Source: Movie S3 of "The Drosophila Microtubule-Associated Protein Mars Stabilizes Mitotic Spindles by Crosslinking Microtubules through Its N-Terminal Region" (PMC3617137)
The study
The authors ask how Mars, a protein needed for early Drosophila development, acts on the mitotic spindle. They split it into an N-terminal half (aa 1–430) and a C-terminal half (aa 431–921), test each half in vitro with purified protein, and express each as a GFP fusion in embryos.

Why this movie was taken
It is part of the basic description of the C-terminal half in living embryos. One transgenic Drosophila embryo at the syncytial blastoderm stage, when nuclei divide in a shared cytoplasm, expresses GFP-C-Mars and is filmed live by confocal microscopy. The single green channel is GFP-C-Mars; there is no separate marker for DNA, microtubules or centrosomes. Single panel, 40 frames. The frame interval, total duration, scale and the GAL4 driver used for this embryo are not stated, and no clock or scale bar is visible in the first and last frames.

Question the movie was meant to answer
Where is GFP-C-Mars in the embryo, and does its distribution change over the time filmed?

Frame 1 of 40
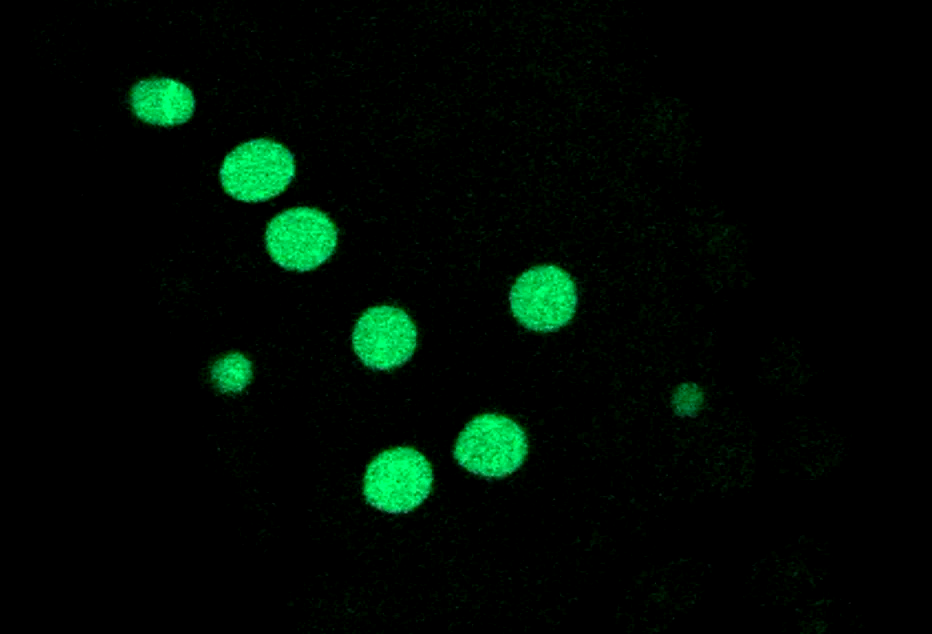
The syncytial fly embryo keeps its nuclei in one shared cytoplasm, where they cycle rapidly between DNA replication and mitosis without cytokinesis. Each nucleus normally builds a spindle between two centrosomes while its envelope opens only partly, chiefly at the poles [PMC4659922]. Full-length Mars, a relative of vertebrate HURP, is known to be nuclear in interphase, to join spindle microtubules once the envelope opens, and to move to decondensing chromosomes after they separate [PMC3898610]. Here GFP tags only the C-terminal half, so the movie can show where that half goes and whether it moves when nuclei divide, although the embryo's own untagged Mars is presumably still at work.

At present most nuclei look interphase or early prophase: GFP-C-Mars fills smooth, round compartments almost evenly and is nearly absent from the cytoplasm, with no spindle- or aster-like pattern. Such strong enrichment implies import or retention behind an intact envelope, probably through a nuclear localization signal or binding inside. The smaller, dimmer discs are probably nuclei clipped by the optical section. The outermost nucleus in the row is oval with a slightly brighter band across it, perhaps protein gathered on denser chromatin. Without a DNA marker, that remains a guess and does not show that this nucleus is ahead of its neighbours.

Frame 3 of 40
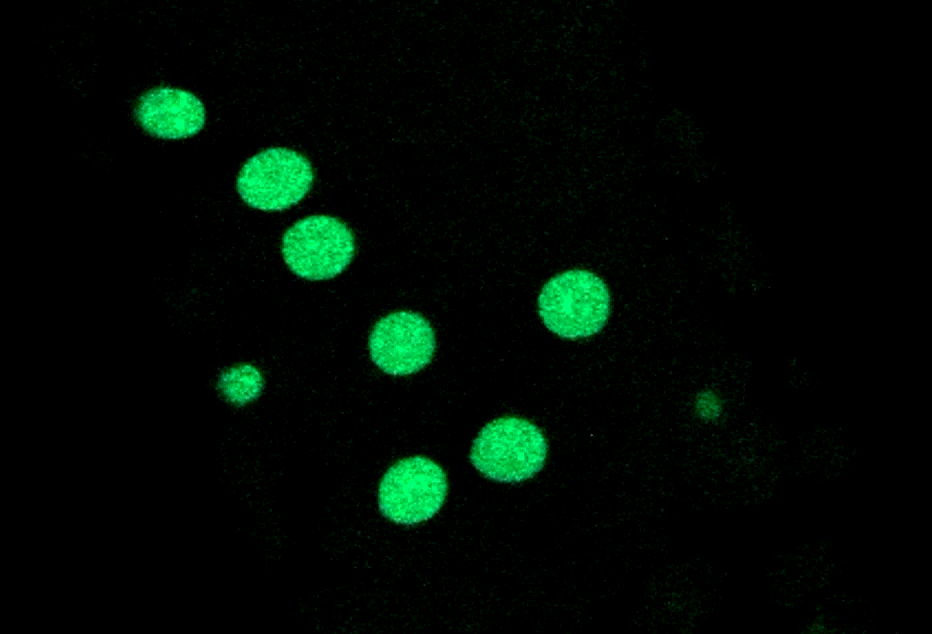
The nuclei stay in the same state, with GFP-C-Mars still packed inside smooth outlines and almost none in the cytoplasm, so their envelopes are probably still intact and still holding or importing the protein. No spindle, aster or chromosome-like pattern has formed.

The brighter band in the outermost nucleus is patchier but still there, and no other nucleus has formed a chromosome-like pattern. A band that persists without sharpening is more likely a denser region inside the nucleus than progressive chromosome condensation.

The nuclei all drift the same way, though not by equal amounts, as expected if the shared cytoplasm is flowing and carrying them; movement of the whole embryo could add to this. A few, including the isolated nucleus beside the main group, look slightly wider. Interphase nuclei do swell as they import protein, but the dimmest disc shrinks meanwhile, so shifts through the optical section could explain these small changes.

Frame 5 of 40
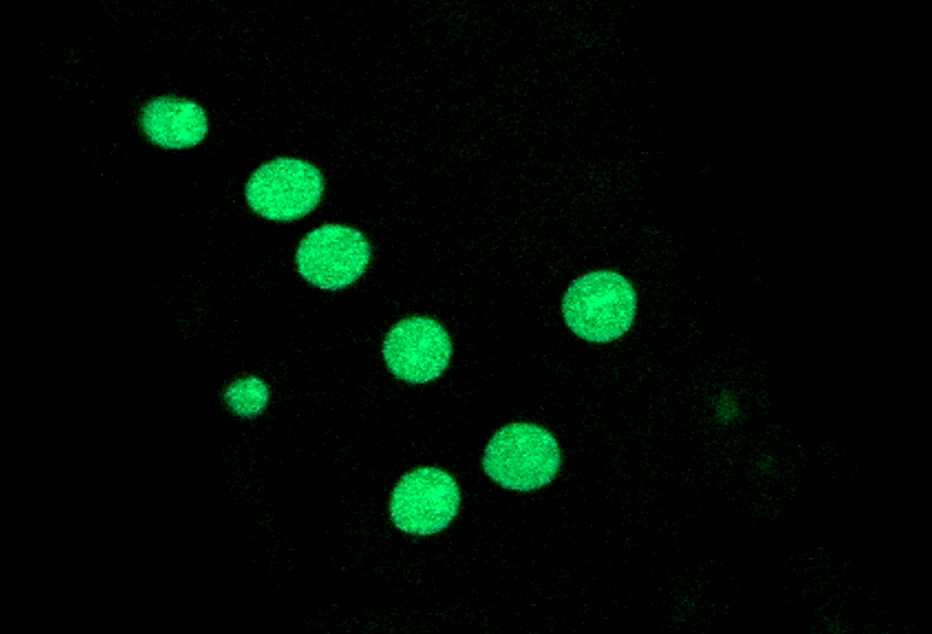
The nuclei are still holding GFP-C-Mars inside smooth boundaries, with very little in the cytoplasm and no spindle or aster, so the interphase or early-prophase reading stands.

What has changed is their spacing. The isolated nucleus travels much farther than the outermost nucleus of the row, and the gap between them widens. A rigid shift of the whole embryo would move all nuclei equally, so the shared cytoplasm is probably flowing and stretching between them, although a rolling curved surface could add to this. Actomyosin contraction and microtubules from the centrosomes are known to move and space nuclei in these embryos, but neither is labelled here.

Several nuclei are again marginally wider, and one in the lower pair loses a slight corner as it rounds, consistent with continued swelling but too small to exclude a focus shift. The isolated nucleus keeps a slightly brighter internal patch, perhaps protein concentrating on chromatin; without a DNA marker, this does not establish prophase.

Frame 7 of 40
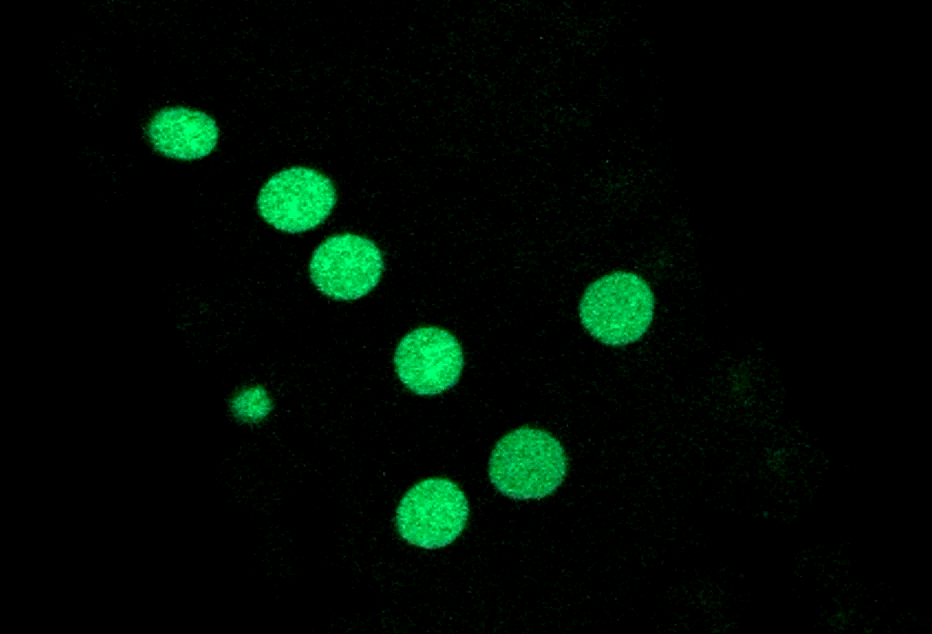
The nuclei are starting to differ in how much GFP-C-Mars they hold. The isolated nucleus and the neighbouring member of the lower pair dim steadily and become more even, while the nuclei in the row stay bright. Bleaching alone should not pick out two nuclei, and their slight swelling looks too small to dilute the protein this much. They may be starting to lose GFP-C-Mars, perhaps as their envelopes become leakier on entering mitosis ahead of the others. A tilt of the section through a curved embryo could also dim this side.

Their outlines remain smooth and no clear cytoplasmic rise, spindle or aster appears, so envelope opening is not established. The isolated nucleus has also lost its brighter patch, which weakens my suggestion that protein was collecting on chromatin there.

The isolated nucleus still outpaces the others sideways, so uneven movement continues. The smallest disc shrinks and dims further, probably as that nucleus slips out of the section.

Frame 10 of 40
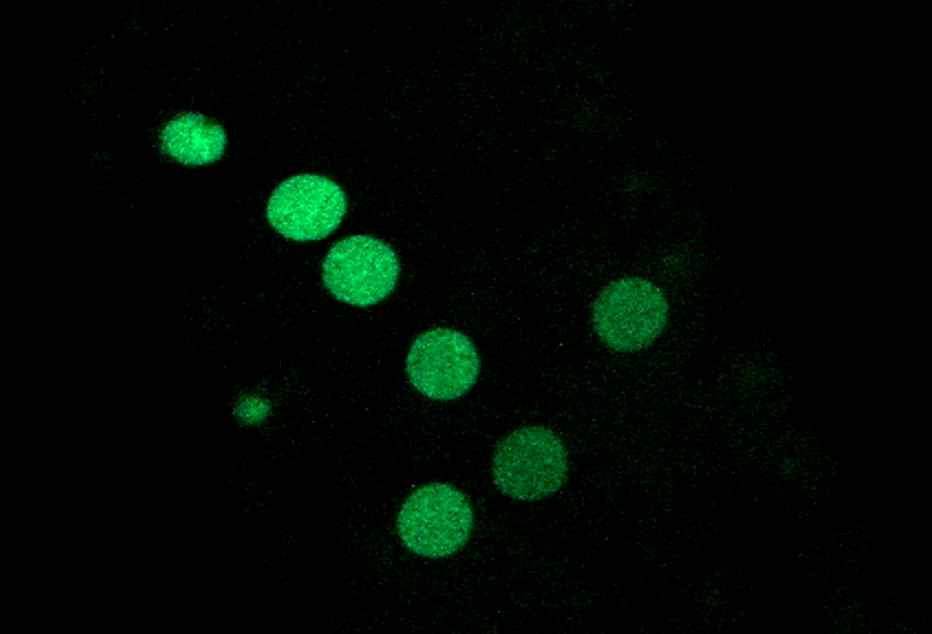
The nuclei are now losing GFP-C-Mars one after another. The isolated nucleus and its neighbour in the lower pair are much dimmer. The other member of that pair and the innermost nucleus of the row have begun to follow, while those farther along the row stay brightest. The dimming discs keep nearly their full width, and the innermost row nucleus even widens, so a tilted section clipping their edges is now a weaker explanation, and uniform bleaching would not spare the far end.

A graded sequence fits a mitotic wave, in which Cdk1–cyclin activity is known to spread through the shared cytoplasm. Envelopes probably become leakier or import slows as each nucleus enters prophase, letting the protein dilute into a much larger volume, which could explain why the cytoplasm barely brightens. Degradation inside nuclei remains possible.

Smooth outlines and an even fill argue against collapse of the envelope, and no spindle pattern has appeared, so C-Mars is leaving without visibly collecting on microtubules.

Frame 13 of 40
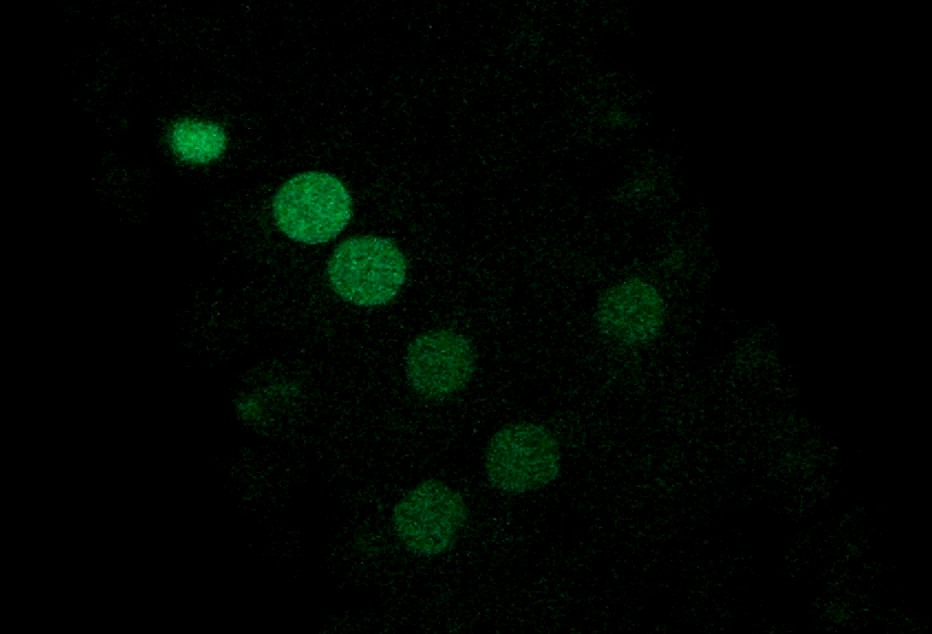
The nuclei are now losing GFP-C-Mars across the whole group, and the loss has reached the row's brighter end. The innermost row nucleus and its lower neighbours fall to nearly the low level of the isolated nucleus, whose own decline has slowed. Loss spreading from nucleus to nucleus strengthens the mitotic-wave reading.

The nuclei farthest along in this loss have softer, slightly narrower outlines. The innermost row nucleus briefly came to a blunt point with haze beyond it, and faint haze now lies beside the lower pair and the smallest disc. The cytoplasm between nuclei also brightens, by roughly two fifths over these frames. Protein is therefore probably escaping into the cytoplasm, perhaps through envelope openings near the centrosomes, where fly nuclei are known to open first. This weakens degradation inside nuclei as the sole explanation and suggests the smallest disc is not only slipping out of section.

What remains inside is still even. No spindle fibres are visible, so C-Mars shows no clear microtubule binding so far.

The nuclei have almost stopped drifting, so the flow that carried them has slowed as they enter mitosis.

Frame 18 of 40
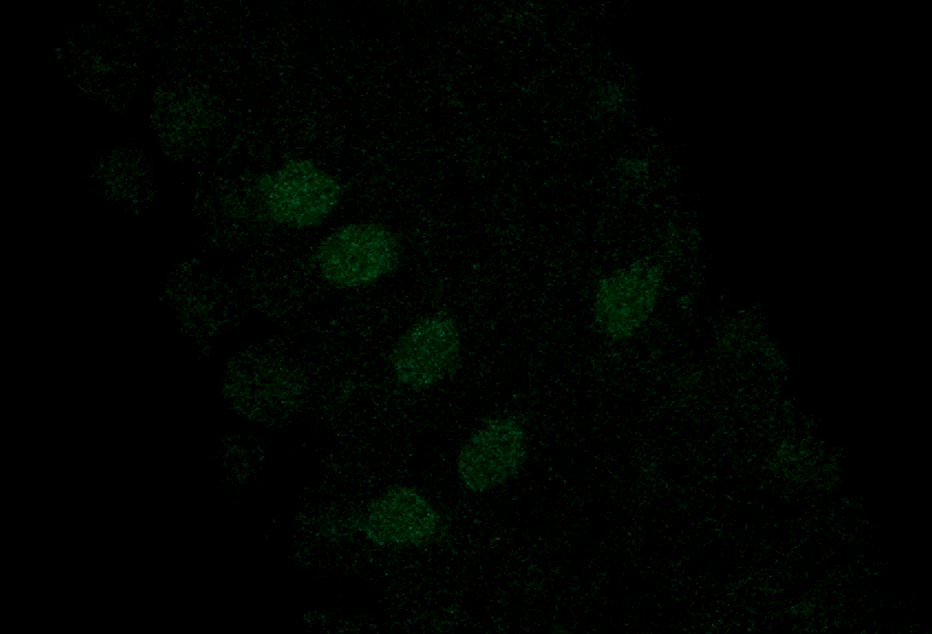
The nuclei have probably passed into prometaphase or metaphase, with their envelopes open enough to let most GFP-C-Mars out. The outer row nuclei lose it quickly at first, then level off, so the whole group ends nearly equally dim and the wave has caught up.

The round nuclei become narrower ovals with blunt, angular ends and softer borders, earliest in the isolated nucleus and lower pair. Each lengthens along its own axis, so a shared stretch is unlikely; centrosome-nucleated microtubules are probably shaping them into spindles. The remaining C-Mars fills these regions diffusely, without fibres, bright poles or asters. The N-terminal half behaves differently: in the paper's companion movie, GFP-N-Mars lights two pole spots and then spindle fibres as nuclei reshape. C-Mars is therefore more likely held within the remnant envelope than bound strongly to microtubules, although faint binding could be lost in a signal this weak.

The outermost nucleus and the smallest disc dissolve into patches at least as broad as a nucleus, and similar patches appear along the embryo edge where no nucleus showed before. They are probably islands of cytoplasm holding protein released from nuclei above or below the section.

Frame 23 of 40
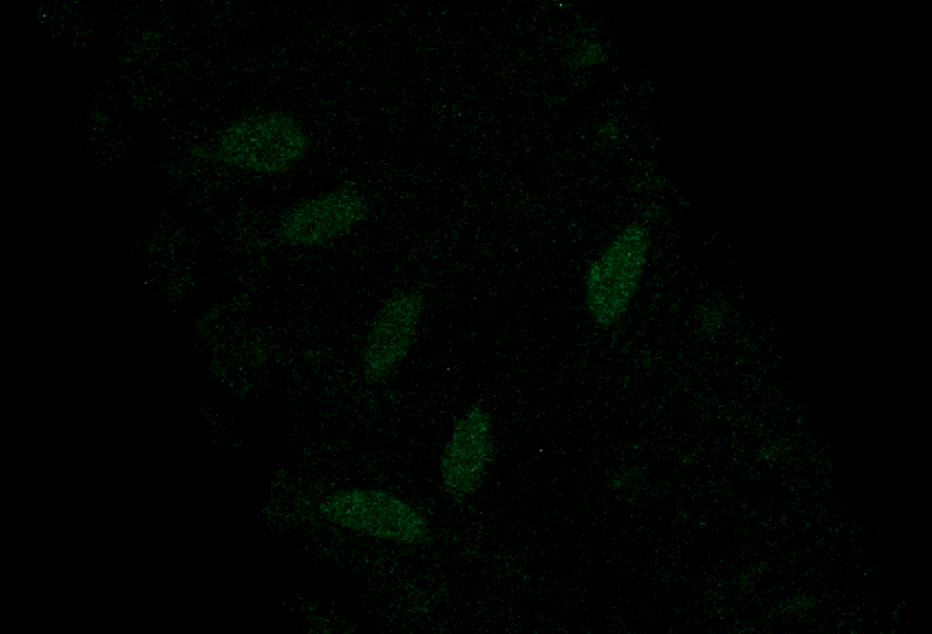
The mitotic figures are now being drawn out into spindle-shaped compartments, probably in metaphase or approaching anaphase. The isolated nucleus, the lower pair and the innermost row nucleus change first, going from blunt ovals to slim bodies a little over twice as long as wide. The next nucleus along the row follows, while the one beyond stays plumper, so the shape change follows roughly the order of the earlier GFP-C-Mars loss.

Each body narrows as it lengthens, and the axes point in different directions, which supports reshaping by a bipolar microtubule array inside each one rather than cytoplasmic stretch.

The loss of GFP-C-Mars is already turning round. The isolated figure has regained about a third of its low signal and the lower pair has begun to rise, while the row figures still dim. What remains fills the whole spindle region, without fibres, bright poles or asters, as expected for protein retained or re-entering within the membranes around the spindle; weak, rapidly exchanging microtubule binding is still possible. No chromosome separation is visible, so anaphase is unproven. The surrounding faint patches fade further.

The figures now drift back against their early direction, the outer row more than twice as far as the isolated figure and lower pair, so cytoplasm is probably flowing back unevenly.

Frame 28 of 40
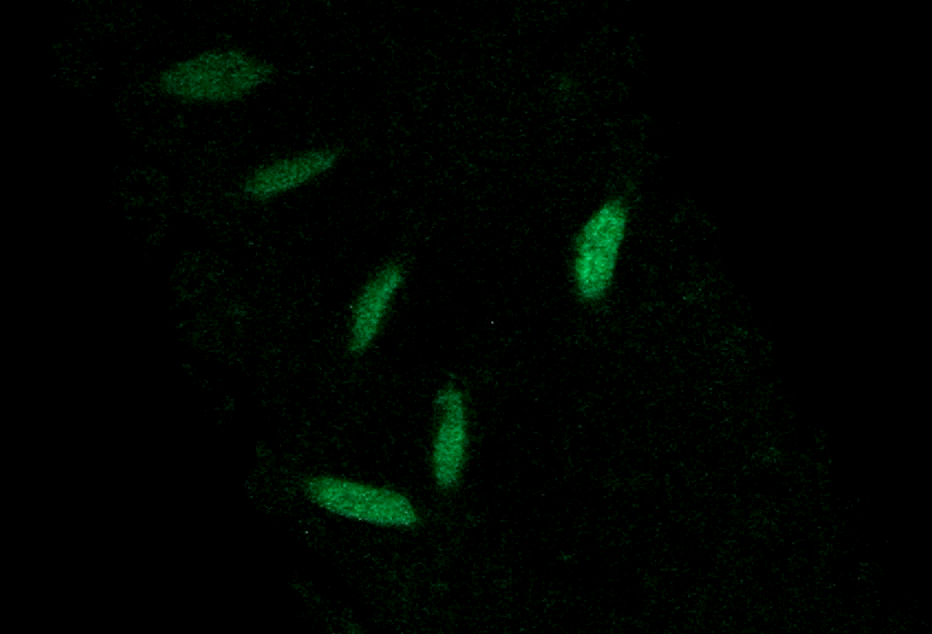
The spindles are now drawing GFP-C-Mars back in, all through the group. The isolated figure, already recovering, gains most, about threefold or more; the lower pair and innermost row figure follow, then the outer row. This roughly repeats the order of loss, as expected if a wave of mitotic exit follows the wave of entry. The signal probably rises as the figures near or enter anaphase, where falling Cdk1–cyclin activity and active phosphatases could restore import or binding.

The lower pair and several row figures also narrow, and the plump outer figure becomes pointed. Narrowing alone cannot explain the gain, because the isolated figure brightens strongly with little narrowing, while the cytoplasm dims by about a seventh, as if C-Mars is being taken out of it.

C-Mars fills each spindle-shaped body almost evenly from end to end, with dimmer fringes on some. Full-strength spindle binding should look different: in the companion movie GFP-N-Mars marks separate fibres and leaves a dark chromosome band across the middle. Resumed uptake or retention within the spindle's membrane remnant is therefore the simpler reading, although weak, spread-out binding to the spindle cannot be excluded. No separating chromosome masses are visible, so anaphase is unproven.

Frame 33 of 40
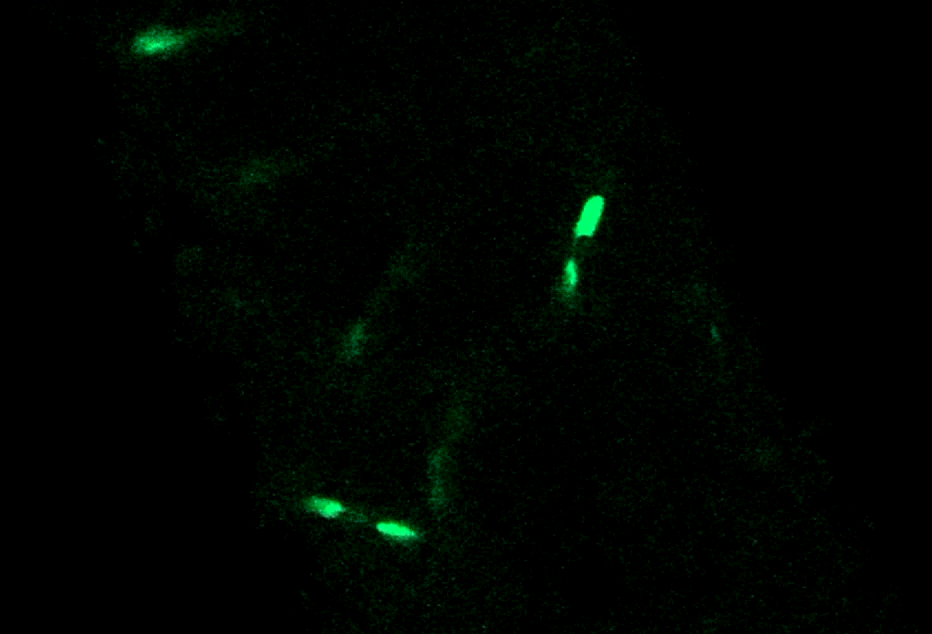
The mitotic figures are now dividing their GFP-C-Mars between two daughter sets, so at least two spindles have probably passed through anaphase toward telophase. The isolated figure splits first and abruptly, within about a frame of being evenly filled, followed by the lower-pair member lying across its partner. In each, C-Mars gathers toward both ends while the middle empties, leaving two bright bodies joined by a faint strand, probably the midzone. The sisters also move apart, by about a fifth in the first pair and nearly a third in the second, as spindles do in anaphase.

Such gathering weakens simple retention of freely diffusing protein in the spindle envelope. As Cdk1 activity falls, C-Mars may bind separating chromatin, as full-length Mars does after chromosomes segregate [PMC3898610], or may be imported into reforming nuclei. The bodies are stretched along the spindle rather than lying as plates across it, so they probably include more than condensed chromatin, perhaps half-spindle or nuclear space around it.

The innermost row figure also becomes a dumbbell, two broad ends joined by a thin strand, before fading, so it is probably dividing too. The outermost row figure still visible concentrates protein at one end with a trailing tail. The remaining figures fade without forming pairs or clearly brightening the cytoplasm. They are probably leaving the optical section, though real loss remains possible.

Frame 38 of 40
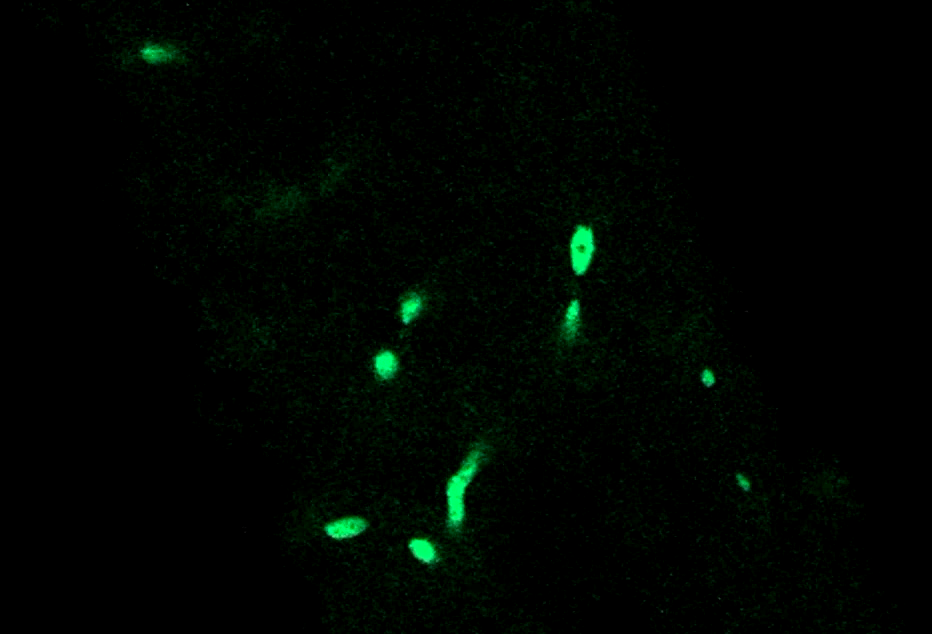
The daughter nuclei are now probably re-forming in telophase and taking GFP-C-Mars back in. In the two earliest figures, the strand between sisters disappears and most of the tapered bodies become smooth ovals, while sister spacing widens by only about an eighth; the dimmer sister of the isolated pair still ends in a blurred tail, probably because it tilts out of the section. The brightest body loses its flat edge and develops a small dark centre, perhaps a region that excludes C-Mars. These rounded shapes favour import behind a new envelope over continued half-spindle binding, though chromatin binding could also retain the protein.

The innermost row figure follows, its faint dumbbell resolving into two brightening, rounding bodies. A dot briefly left between them is probably a midzone remnant. This recovery argues against real loss there: the faintness was temporary or due to focus. The other lower-pair figure also brightens, but remains a bent band without clear sisters.

Two small spots strengthen near the embryo edge, perhaps sisters clipped by the section. The outer row still shows no resolved pairs.

The group has also turned and begun drifting back the other way. In other fly embryos nuclei are known to shift together after metaphase and again after anaphase [PMC3813724], so these swings probably belong to the division cycle.

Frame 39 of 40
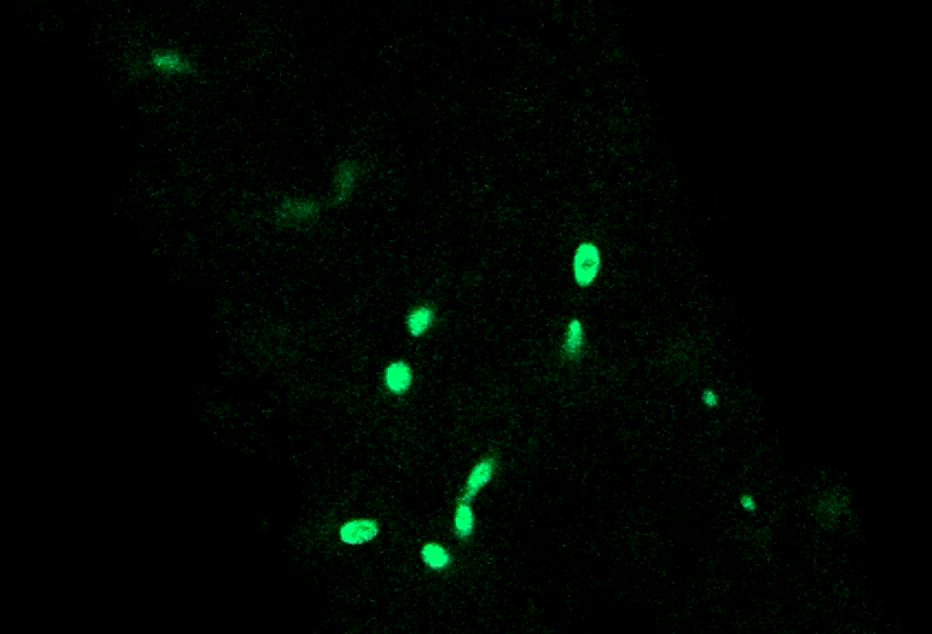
The last lower-pair figure now shows its GFP-C-Mars divided between two sisters, so it too has passed through late anaphase or telophase. Its bent band separates into two bright oval bodies joined by a thin strand, probably the midzone. This nucleus was among the first to lose C-Mars and to start regaining it, so the late appearance of its sisters need not mean late division. They also lie closer together than the other pairs, so the spindle was probably tilted in depth or out of focus while it divided.

The older daughters become shorter and plumper, and the innermost row sisters enlarge and brighten with no remnant between them. Sister spacing barely changes, so this is growth and rounding rather than separation. It supports import behind resealing envelopes, with chromatin decondensing. The brightest daughter keeps its dark centre, now a short streak, making a genuine C-Mars-poor region more likely.

One outer row figure shows two faint, clearer patches, possibly sisters out of focus. The edge spots lie farther apart than any resolved sisters, which weakens my suggestion that they form one pair.

